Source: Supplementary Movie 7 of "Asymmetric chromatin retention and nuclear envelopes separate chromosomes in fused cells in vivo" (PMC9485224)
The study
In intact, dissected third-instar Drosophila larval brains, the authors use a 532 nm pulsed laser to make a small lesion between a neural stem cell (neuroblast, NB) and a neighbouring, smaller differentiating ganglion mother cell (GMC). GMC chromatin then enters the neuroblast, giving an NB-GMC hybrid cell. They ask how chromosomes of the two origins behave when the hybrid divides.

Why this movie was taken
To test the role of centrosomes, fusion was induced in asl (asterless) mutant brains, whose neuroblasts lack functional centrosomes. Cyan is chromatin (histone marker His2A::GFP); white is microtubules (cherry::Jupiter). Surrounding brain cells also carry the markers. An opening title card gives the key: green arrow, NB chromatin; red arrows, GMC chromatin. Live spinning-disc confocal imaging, one merged panel. The printed clock appears to be h:mm:ss, with 1:37:00 on the last frame; the frame interval is not given for this movie (30 s to 4 min across the study). Scale bar 5 µm.

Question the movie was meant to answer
Without functional centrosomes, what spindle organisation does a hybrid cell have, and where do the NB and GMC chromatin lie relative to each other over time?

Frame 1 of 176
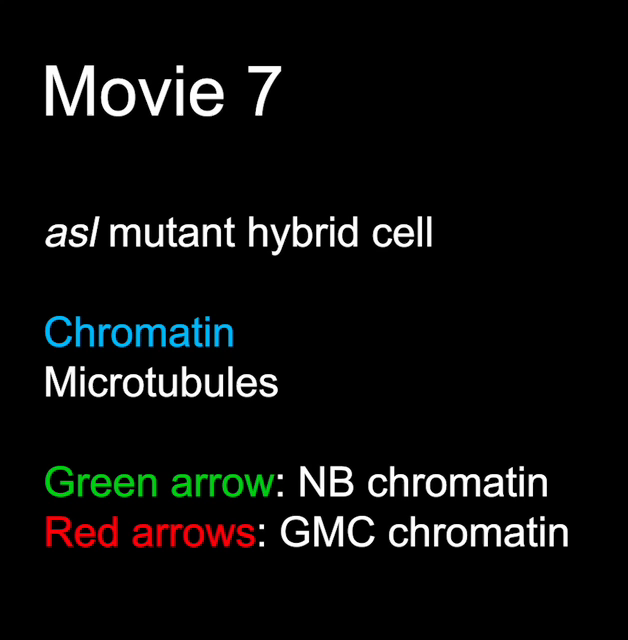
The system is a Drosophila larval neuroblast, a large neural stem cell that divides asymmetrically, renewing itself and budding off a small ganglion mother cell (GMC), which normally divides once more to make neurons or glia. In wild-type neuroblasts, a centrosome stays active at the apical cortex through interphase, and a second matures before mitosis; together they nucleate the microtubules that set up a bipolar spindle along the polarity axis. Asterless is needed for centriole duplication and pericentriolar recruitment, so asl mutant neuroblasts lack functional centrosomes. Other work shows that they still build spindles, more slowly, from microtubules nucleated around chromatin and along existing microtubules, with motors focusing the poles.

The hybrid adds GMC chromatin to this cytoplasm. If centrosomes hold the two genomes apart, by each set organising its own spindle, losing them should let the chromosomes mix on one array. If separation persists, chromatin-driven assembly or the initial distance between nuclei probably suffices. His2A::GFP will report chromosome position and condensation, and cherry::Jupiter the microtubules.

No cell is visible yet: this title card only identifies an asl mutant hybrid and says one arrow will mark neuroblast chromatin and several GMC chromatin, so the cell-cycle stage and the arrangement of the genomes remain unknown.

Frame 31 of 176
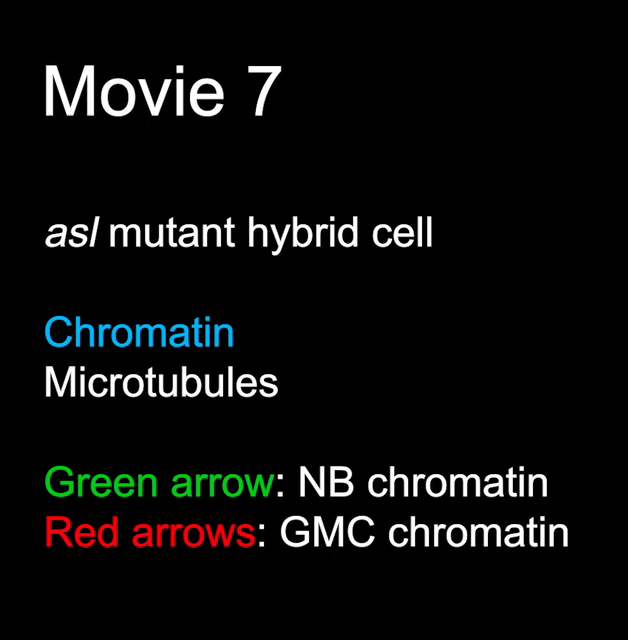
The hybrid cell has not yet been shown: the title card is unchanged, so these frames carry no biological time and say nothing about the cell's chromatin or microtubules. The questions from the first note stand untouched.

When the cell appears, the first thing to establish is whether the neuroblast and GMC chromatin start as separate masses, and whether both are condensed, since a shared cytoplasm should expose both to the same mitotic kinases even if the two nuclei entered fusion at different cell-cycle stages. The second is where cherry::Jupiter first accumulates. Microtubules gathering around each chromatin mass, without earlier asters, would fit chromatin-driven assembly in the absence of centrosomes; discrete asters before nuclear envelope breakdown would instead suggest some residual centrosome activity in this asl mutant.

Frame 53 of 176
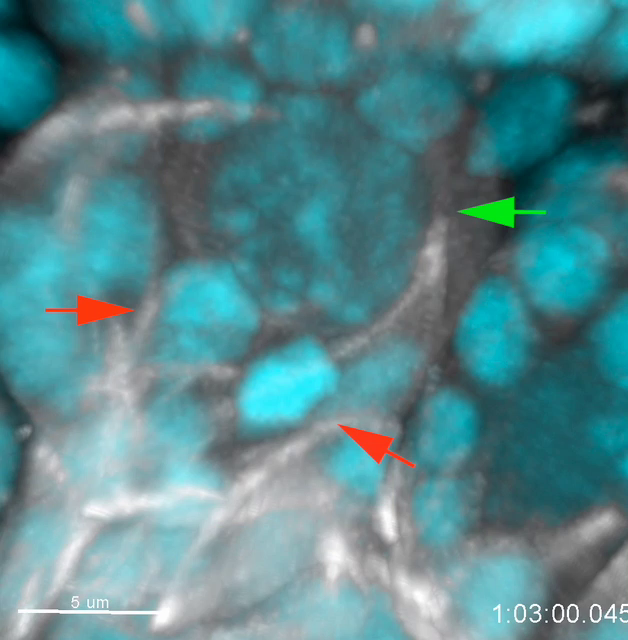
The hybrid is still in interphase or at most early prophase, with its genomes packaged separately. The neuroblast nucleus is about 7 to 8 µm across, and its His2A::GFP is dilute and patchy, as expected of decondensed chromatin in a large stem-cell nucleus, perhaps just starting to condense. Two GMC nuclei, each about 3 µm across, lie against one side of it. They are brighter because similar DNA is packed into less volume; the brightest may also be more condensed, or damaged by the laser. So the genomes start side by side but unmixed.

Cherry::Jupiter stays out of the neuroblast nucleus, so its envelope is probably intact. Microtubules form curved bundles along the cell's edge and between the neuroblast nucleus and the lower GMC nucleus, with no clear aster in this plane, which fits lost centrosome activity. Some bundles may belong to neighbouring cells. Fusion itself is not shown: the clock already reads 1:03:00, and I cannot see whether membrane still separates these nuclei.

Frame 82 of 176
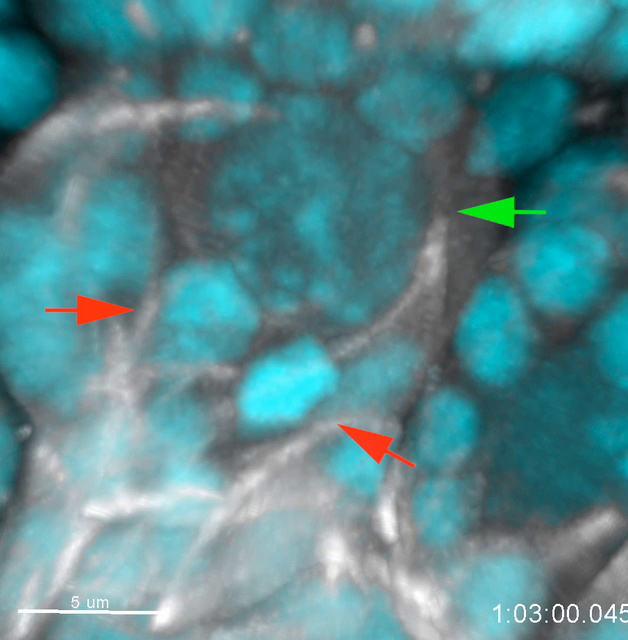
The hybrid has not advanced: this is one held image, with the clock fixed at 1:03:00, so the unchanged chromatin and microtubules say nothing about how stable or slow the cell is. It remains at the starting state, with decondensed or barely condensing neuroblast chromatin beside separate, compact GMC nuclei, and cherry::Jupiter outside the neuroblast nucleus.

One identification needs loosening. The lower GMC arrow ends near the junction of the very bright nucleus and a dimmer one beside it, so either could be the GMC chromatin meant, and I was too definite in counting exactly two. The thick microtubule bundle curving along the neuroblast nucleus runs down between that nucleus and this pair. If the cells have fused, it is probably an interphase bundle in shared cytoplasm; if not, it may mark a remaining cell border. Which nuclei condense together with the neuroblast's chromatin should help show which ones share its cytoplasm.

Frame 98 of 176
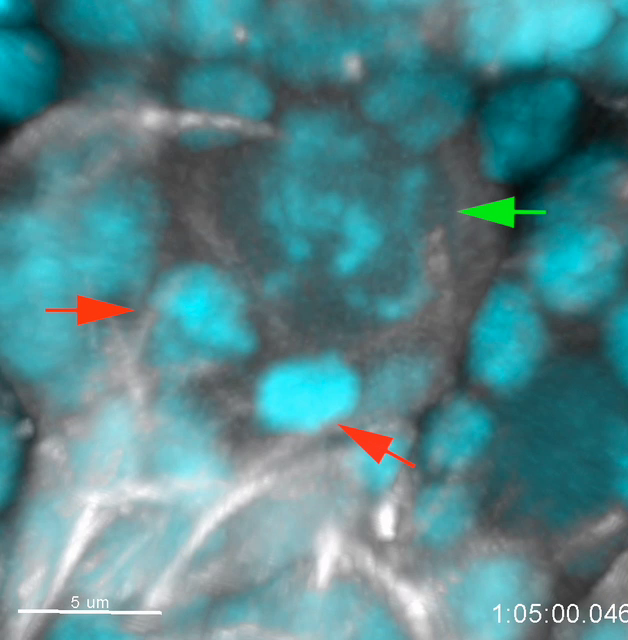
The hybrid is entering mitosis: over two minutes by the clock, the neuroblast's chromatin gathers from a faint, patchy network into brighter clumps and thick strands separated by dark nucleoplasm, as in prophase. The GMC nucleus on the left also becomes lumpy, with its histone signal concentrated in an irregular mass. This near-synchrony fits mitotic kinases acting through shared cytoplasm, though a focus shift may exaggerate it and a GMC could enter mitosis independently. The very bright nucleus stays compact and uniform, so it gives no such sign. It has moved so that the lower arrow now meets it, making it the likelier GMC chromatin than its dim neighbour.

The microtubule bundle beside the neuroblast nucleus thins to a short remnant, probably as interphase microtubules disassemble. No aster or spindle appears in this plane, and cherry::Jupiter has not visibly gathered around the chromosomes, so the neuroblast's nuclear envelope is probably still largely intact. The genomes remain separate.

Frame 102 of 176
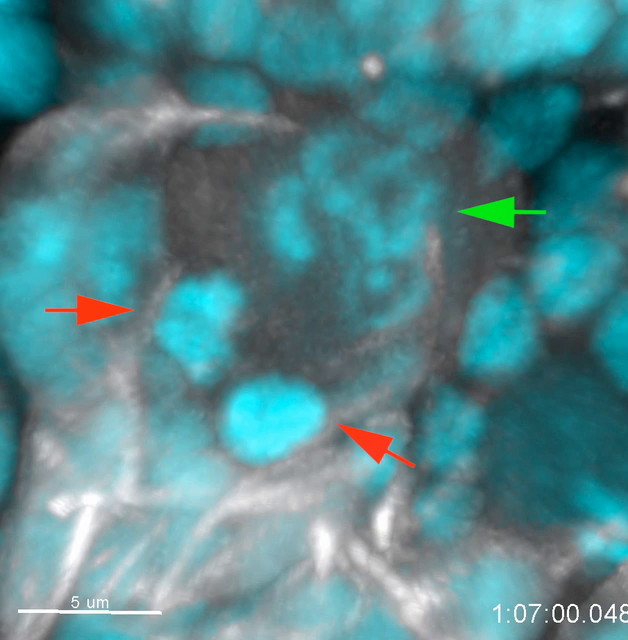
The hybrid moves deeper into prophase, and its genomes are condensing in parallel but apart. Within two minutes the neuroblast's clumps resolve into thick, rod-like chromosomes, gathered on the side away from the GMC chromatin. The left GMC nucleus loses its dimmer rim and shrinks to a dense, lobed clump, strengthening the case that it shares the neuroblast's mitotic kinases; no microtubule seam now separates them in this plane. The very bright GMC nucleus rounds and shifts about 1.5 µm outward but stays smooth, so it may be damaged, already very compact, or not responding.

The diffuse histone signal around the neuroblast chromosomes fades on the GMC-facing side, where faint cherry::Jupiter haze blurs the nuclear edge. The envelope may be starting to leak, though a focus change could look similar. No aster or spindle is visible, so spindle poles probably did not create this starting separation. The bundle beside the neuroblast nucleus persists faintly, so its disassembly is incomplete.

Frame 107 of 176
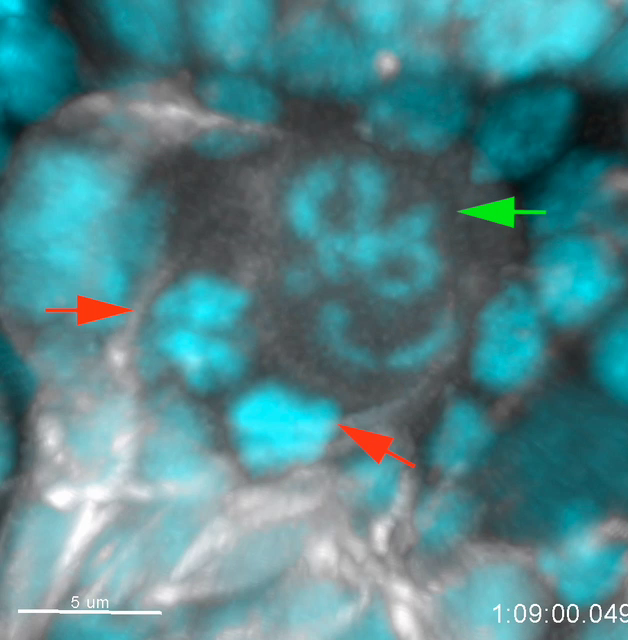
The hybrid reaches the end of prophase: its neuroblast nucleus stops excluding cytoplasmic protein, and all three chromatin masses now appear to respond together. Over two minutes the neuroblast's chromatin resolves into discrete, curved chromosomes as the histone haze between them clears. Two arcs still trace the rounded nuclear boundary facing the lower GMC chromatin, so some chromosomes probably remain near the envelope or its remnants. The earlier impression that they had gathered away from the GMC side was therefore at least partly a matter of focal plane.

The left GMC mass opens into thick lobes, and the very bright one, smooth until now, becomes angular and faintly banded. This weakens the idea that it was damaged or unresponsive and supports shared mitotic kinases.

Cherry::Jupiter between the neuroblast chromosomes, dimmer than the cytoplasm at 1:07, matches it at 1:08 and exceeds it by about a quarter at 1:09. The envelope has therefore probably become permeable, letting tubulin reach the chromosomes. The microtubule bundle beside the nucleus thins to a faint line, but no aster or spindle is visible. The genomes stay apart without one.

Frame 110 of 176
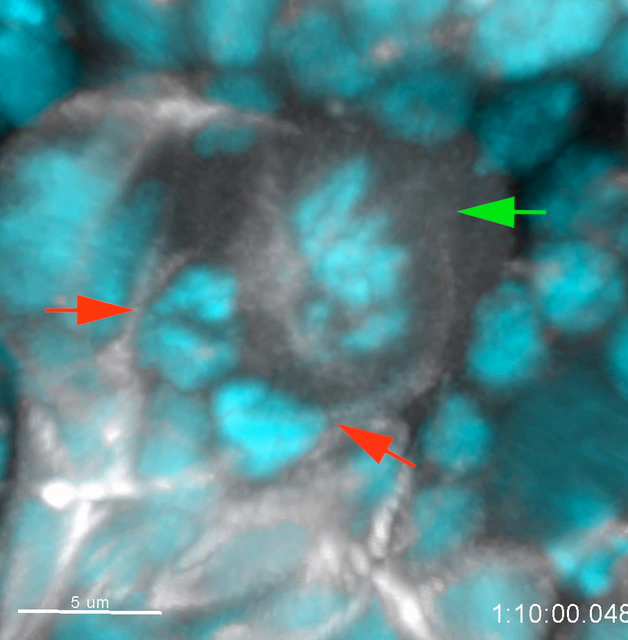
The hybrid leaves prophase and begins building a spindle around its neuroblast chromosomes, the nuclear envelope having probably already opened. Within one minute these chromosomes leave their spread-out arcs at the nuclear edge and collapse into a tighter cluster about 4 by 7 µm, as in early prometaphase, when microtubules first push and pull on chromosomes freed from the envelope. A change of focal plane may add to the apparent jump.

Cherry::Jupiter now collects as a diffuse crescent against this cluster, mainly on the side facing the left GMC chromatin. The crescent has no point-like focus, so it fits assembly near chromatin better than an aster, although a pole outside this plane is possible. The faint rim curving round the opposite side lies where the bundle beside the nucleus has been thinning, so it is more likely that bundle's remnant than part of the new spindle.

The left GMC mass is now split by a dark cleft, and the lower one stays dense and angular. Neither has moved toward the neuroblast chromosomes, and no comparable microtubule array is yet clear around them.

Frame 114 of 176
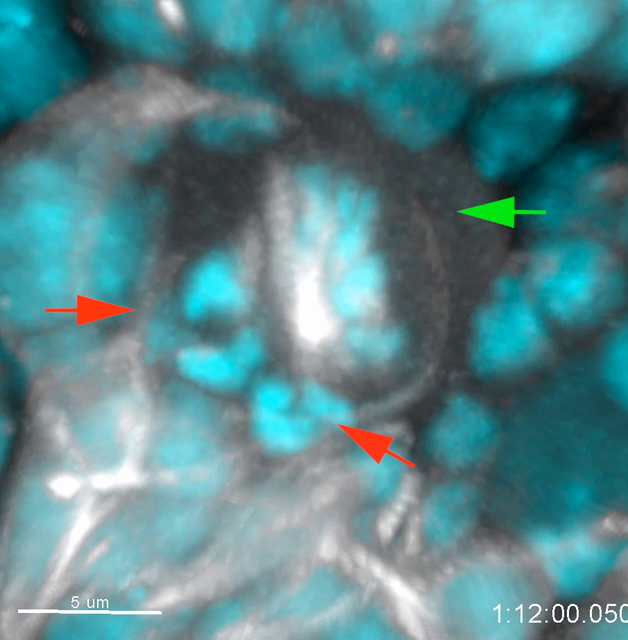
The hybrid is now in prometaphase and building a dense microtubule array on the neuroblast chromosomes, without a visible aster. Most of the change comes within one minute, as the diffuse cherry::Jupiter crescent becomes a bright band about 6 µm long, lying along the GMC-facing side of the chromosomes. By 1:12:00 the chromosomes have drawn out parallel to it. Such rapid growth beside chromatin fits Ran-dependent nucleation amplified by augmin, with motors bundling the filaments. The brightest spot, near the band's lower end, could be a forming pole or simply dense overlap; bipolarity is not established.

Both GMC masses condense further: the left separates into two dense clumps and the lower opens into lobes. The nearer parts shift roughly 1 µm toward the neuroblast array, yet a gap remains. A faint microtubule streak beside the left GMC chromatin may be its own small array or an offshoot of the main one. So far, the genomes remain apart while microtubules assemble preferentially on the neuroblast set.

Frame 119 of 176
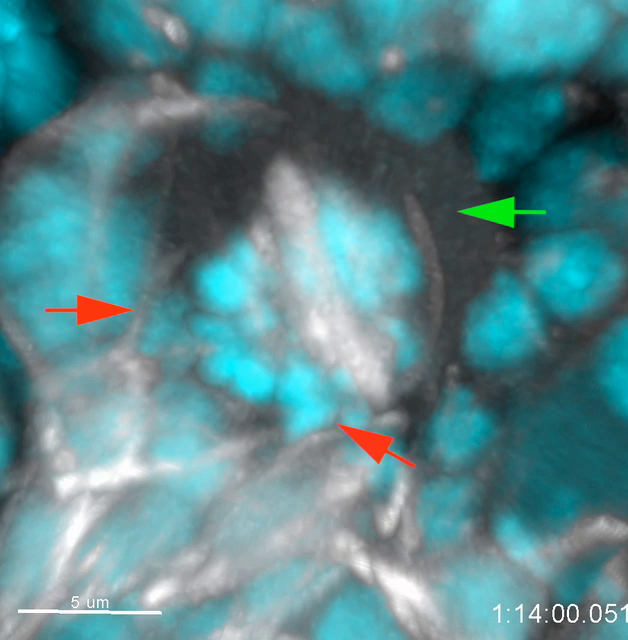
The hybrid is shaping its microtubule array into an elongated, spindle-like structure with neuroblast chromatin along one flank and GMC chromatin along the other. Over two minutes the cherry::Jupiter band lengthens from about 7 to 9 µm, tilts and tapers toward both ends, as expected if motors slide and gather microtubules into poles without centrosomes. Its brightest spot spreads out along the band, so that spot was more likely dense overlap than a pole. Neither tip bears an aster, and bipolar function is still unproven.

The GMC masses break into more lobes and shift up to about 1 µm inward, forming an arc that nearly touches the array. The streak beside the left GMC chromatin now runs alongside the main band, so it may be joining it, and kinetochore capture could be drawing these chromosomes in. My earlier view of an array serving mainly neuroblast chromosomes therefore needs softening: both genomes may be sharing one spindle, yet they remain unmixed on opposite sides.

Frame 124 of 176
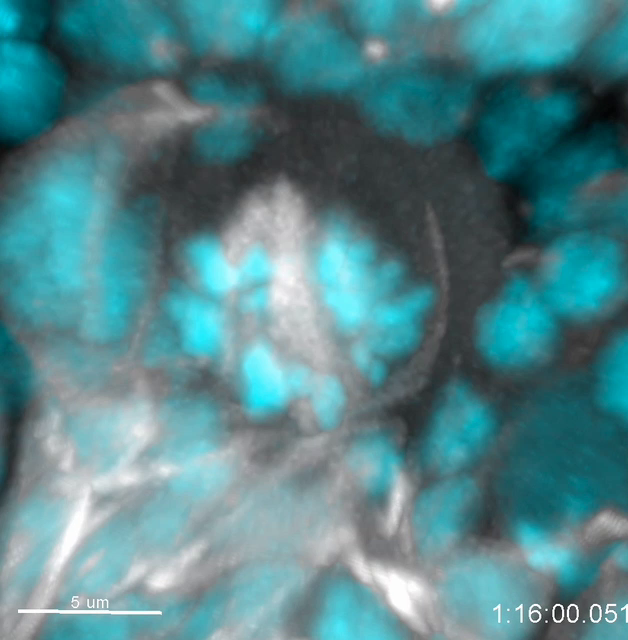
The hybrid keeps a two-ended microtubule array while redistributing it between both genomes. Over two minutes the array stays about 8.5 µm long and 5 to 5.5 µm wide, but cherry::Jupiter shifts from one dense rod into several lengthwise bundles that run along and between the two chromatin sets. They converge at the end away from the lower GMC chromatin, as expected if motors focus minus ends into an acentrosomal pole while chromosomes nucleate or capture microtubules on both sides. The opposite end loosens from about 2 to 3 µm wide yet reaches as far as before, so it is better read as a poorly focused pole, crowded by GMC chromatin, than as a missing one. A tilt out of plane could add to the wedge shape.

GMC chromatin separates into distinct clumps, some now embedded in the array's edge with thin microtubule streaks between them, which strengthens the case for a shared spindle. Neuroblast chromosomes spread irregular arms along the other flank, without a metaphase plate. A small piece at the loose end probably came off the lower GMC mass, and a fragment near the left GMC clumps cannot be assigned. The main sets remain separated by roughly 1.5 to 2.5 µm of microtubules.

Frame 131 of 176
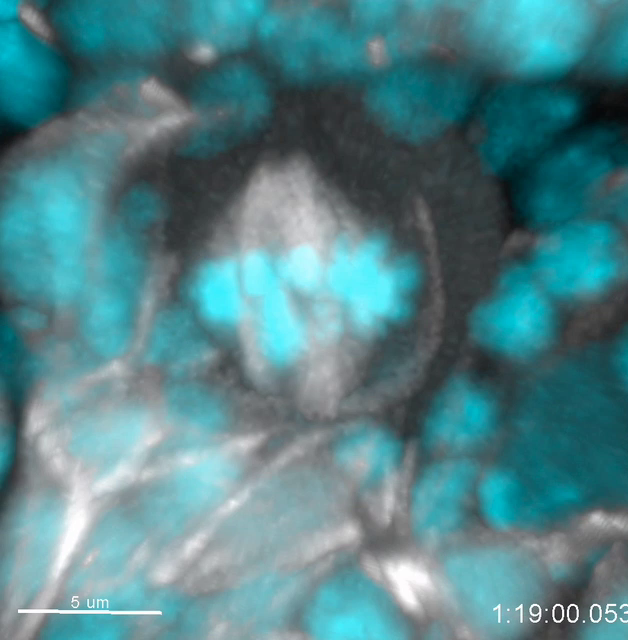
The hybrid brings both genomes toward a common equator on a bipolar spindle without visible asters. The microtubule array stays about 8 to 9 µm long from 1:16 to 1:19. What changes is that chromatin clears its looser end, so that by 1:18 a half-spindle extends on each side of the chromosomes. The second pole thus emerges mainly as chromosomes congress out of that end and motors bundle the microtubules already there, rather than by growth of a new half. That half remains split into bundles flanking the elongated GMC clump, so its pole is incompletely focused.

The lower GMC chromatin moves about 2 µm toward the equator and stretches along the spindle axis, and a small piece, probably also GMC-derived, leaves the same end, as expected of kinetochore attachment and chromokinesin forces. The microtubule-filled gap between the genomes narrows from about 2 µm to below 0.5 µm along most of the plate. By continuity, GMC chromatin still occupies one side of this prometaphase plate and neuroblast chromatin the other. A central clump drifts about 1 µm from the GMC side toward the neuroblast side, but its origin is uncertain, so limited mixing there cannot be excluded.

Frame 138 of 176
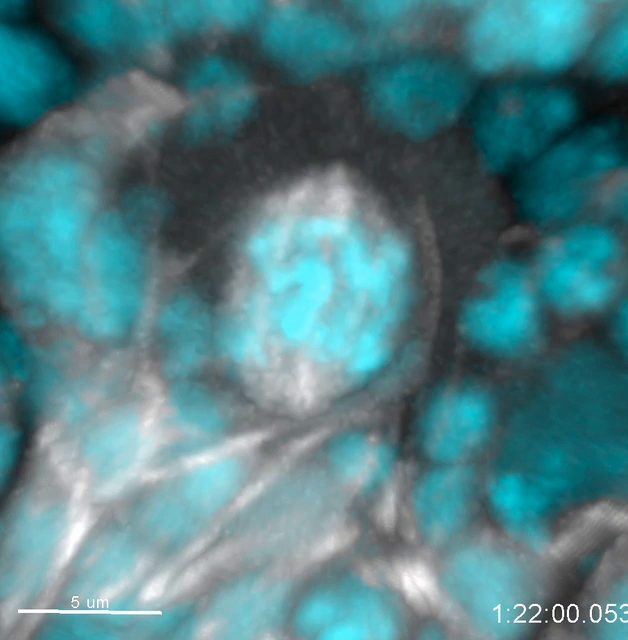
The hybrid probably enters anaphase between 1:21:00 and 1:22:00. In that minute the chromatin changes from solid clumps across the equator to dimmer, finer strands reaching toward both poles, lengthening along the spindle from about 4 to 5.5 µm while narrowing across it. This fits separase cleaving cohesin in both genomes at once, under one shared checkpoint, so that sister chromatids trail their arms poleward. The spindle stays about 9 µm long, so poleward chromosome movement precedes any clear spindle elongation. A tilted plate could mimic this spread, but both poles remain visible in plane, and two separate chromatid sets have yet to appear.

Beforehand, the lower bundles converge into a more focused pole, still without an aster. The GMC clump stretched along the axis rounds up near the equator, and at 1:21:00 a microtubule-filled gap still separates it from the neuroblast side. It may be the bright mass now left in the middle, perhaps lagging or not yet separated. With the gap lost, origins can no longer be assigned confidently.

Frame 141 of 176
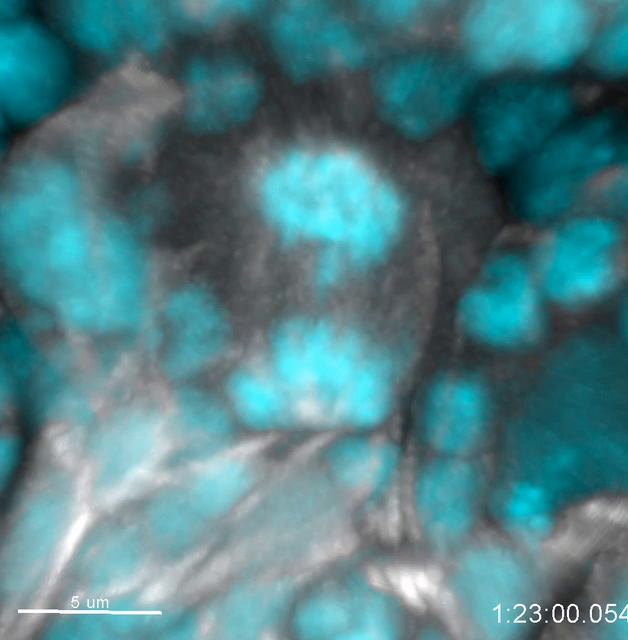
The hybrid is now clearly in anaphase: between 1:22:00 and 1:23:00 its chromatin resolves into two sets whose centres lie about 6 µm apart, confirming that an acentrosomal spindle can segregate the combined chromatin into two groups. The bright microtubule wedges shrink to a faint rim at the upper pole and a small focus cupped by the lower set, as expected when kinetochore fibres shorten. Chromatin now reaches slightly beyond both former poles, so the spindle has probably elongated too, with motors sliding the faint microtubules between the sets.

The bright central mass has left the equator, so it was not stuck there. One arm still trails about 1.5 µm from the upper set, either a long or a late-separating chromatid.

The lower set is lobed, with its left part set off by a notch. That could be GMC-derived chromatin, but the upper set shows no matching division, so separation of the genomes through anaphase is unproven. The lower set abuts the cell edge, while the upper retains more surrounding cytoplasm, suggesting asymmetric division; no furrow is visible yet.

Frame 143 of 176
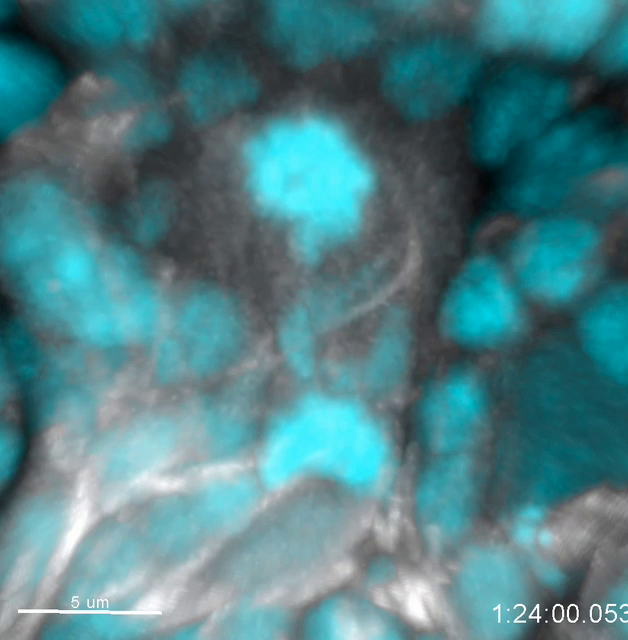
The hybrid moves into late anaphase, driving its two chromatin sets apart while each one compacts. In one minute their centres separate from about 6 to 9 µm. Kinetochore fibres were already short, so this gain is mostly spindle elongation (anaphase B), probably by motors sliding midzone microtubules, which evidently doesn't require functional centrosomes. The arm trailing from the upper set retracts to a stub, with no continuous chromatin bridge visible.

The peripheral microtubule bundle, which ran along the cell's side, now bends sharply inward between the sets, suggesting that the cleavage furrow is ingressing and sweeping microtubules toward the midzone. The furrow leaves more cytoplasm around the upper set, consistent with asymmetric division. Dim histone patches beside the midzone are probably neighbouring nuclei around the furrow, though lagging chromatin isn't excluded.

The notch in the lower set has vanished into a smooth crescent cupping its pole, so my suggestion that it marked GMC-derived chromatin loses support; neither set shows a visible boundary between genomes.

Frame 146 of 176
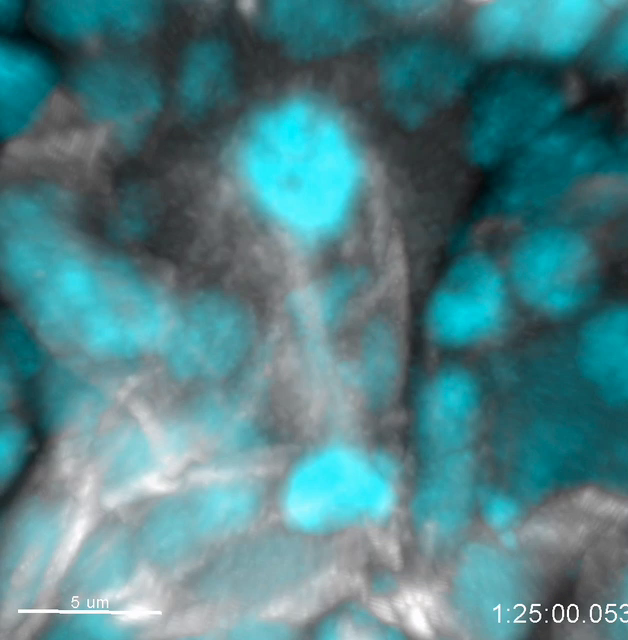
The hybrid continues through late anaphase toward telophase, moving its two chromatin sets from about 9 to 11 µm apart in one minute, more slowly than in the minute before. Cherry::Jupiter now forms a straight band about 1 µm wide joining the sets. This is probably the central spindle, whose overlapping microtubules kinesin motors slide apart, and it supports centrosome-independent anaphase B.

The trailing stub merges into the upper set, which rounds up, while the lower crescent compacts into a smaller cap. Both are probably gathering into single masses before nuclear envelopes reform, and neither shows a boundary between genomes. Faint histone signal along the central band could be overlapping neighbouring nuclei or a thin bridge.

The cell is narrowing around its midzone. The peripheral bundle straightens, leaving only a faint inward branch, but lies about 0.7 µm further inward, and the neighbouring nuclei on that side move in by a similar distance. This fits an ingressing furrow that draws neighbours into the space, although the sharp bend was short-lived and elongation alone would also thin the cell. Completed cytokinesis remains undemonstrated.

